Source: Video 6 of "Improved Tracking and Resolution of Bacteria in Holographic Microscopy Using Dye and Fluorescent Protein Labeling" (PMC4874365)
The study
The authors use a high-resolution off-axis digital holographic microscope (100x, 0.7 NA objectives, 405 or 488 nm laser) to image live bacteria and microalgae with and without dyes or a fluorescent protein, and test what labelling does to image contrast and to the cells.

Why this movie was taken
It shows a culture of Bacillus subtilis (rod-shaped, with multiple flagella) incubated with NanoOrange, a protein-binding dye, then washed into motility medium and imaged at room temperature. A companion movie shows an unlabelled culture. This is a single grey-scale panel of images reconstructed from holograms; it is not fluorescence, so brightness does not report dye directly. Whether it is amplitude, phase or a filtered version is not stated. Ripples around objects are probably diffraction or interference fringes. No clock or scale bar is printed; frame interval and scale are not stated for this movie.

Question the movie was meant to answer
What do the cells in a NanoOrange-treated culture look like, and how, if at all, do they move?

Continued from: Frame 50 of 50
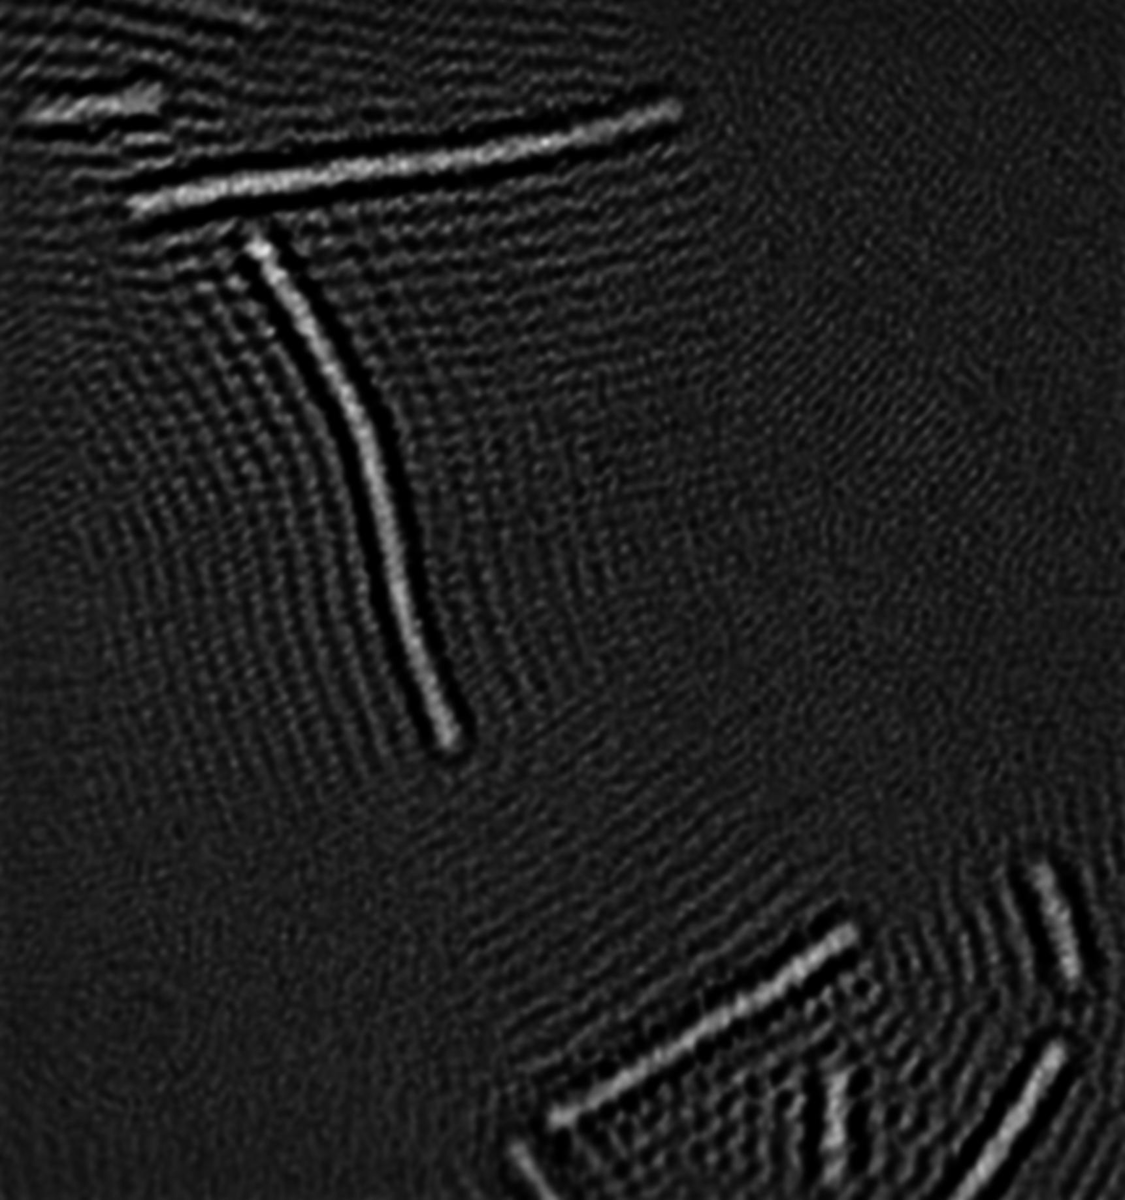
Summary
Bacillus subtilis grows as a rod, divides by septation and separates when autolysins cut the shared wall. In other work, laboratory strains typically form long sessile chains during exponential growth, with motile single or double cells commoner toward stationary phase (PMC13277317). In this treated culture, long curved filaments, probably chains, dominate over short rods. From frame 1 to 50 they are carried about 14 cell widths in nearly one direction, whatever way each points, by what is probably slow flow. Repeated standstills are duplicated frames. The drift brings a newcomer filament into view from about frame 24 and a third short rod by frame 38.

Small differences build up slowly. The upper angled filament turns four to five degrees (frames 1–50) and the isolated filament three to four degrees in the same sense, while the newcomer turns about three degrees the opposite way (frames 33–50). The short rod outside the group slips one and a half to two cell widths sideways past the facing filament's end, mostly by frame 24, and turns about twelve degrees before turning partly back. Uneven flow fits these; stage drift alone does not. No cell visibly grows or divides. Without a clock, only frame numbers can be given.

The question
The movie answers this partly. Treated cells look like smooth, gently curved filaments, about three to five times the length of the short rods, with stable curvature and no clearly resolved septa or flagella (frames 1, 13 and 50). They move, but show no swimming: filaments drift broadside or lengthwise together, and none of the three short rods runs, reverses or tumbles (frames 1–50; third rod, 38–50). Heat-killed *B. subtilis* in another holographic study likewise showed only slight drift and Brownian motion at 28 °C (PMC9069135), though this does not show that these cells are dead. Weak thrust hidden within the flow cannot be excluded.

Another movie of the paper (Video 5), probably the unlabelled companion, also holds long filaments and short rods, so the long form need not come from the dye. There, cells shift and turn independently and long bodies change shape between frames. The contrast suggests less independent motion in the treated culture, but an unknown frame interval, depth and flow could also explain it. Neither movie shows whether NanoOrange, washing or an already sessile state stops the cells here.

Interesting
1. Several filaments lie nearly end to end at sharp angles, and the angled pair keeps its corner gap even as its upper member turns (frames 1–50). The gap is slightly wider than a cell, so touching sisters hinged at a partly split septum are less likely than neighbours in shared flow, though fringes could hide a thin link. Confidence in attachment is low. Membrane and wall stains, or gentle shear, would test it.

2. The newcomer has a dip in contrast about halfway along that stays with the body (frames 43–50). It could be a junction between chained cells, or a fringe travelling with its neighbours. Confidence is low. Membrane and DNA staining would separate these, and would show whether the long bodies are chains or undivided cells.

3. The isolated filament keeps a bend of about 16 degrees to within a degree while it drifts (frames 24–50). The bend may be built into the wall or arise from a small angle between chained cells. I am fairly confident it is stable in this projection, but not of its cause. Tracking curvature during controlled flow, with septa labelled, would test whether bends coincide with junctions.

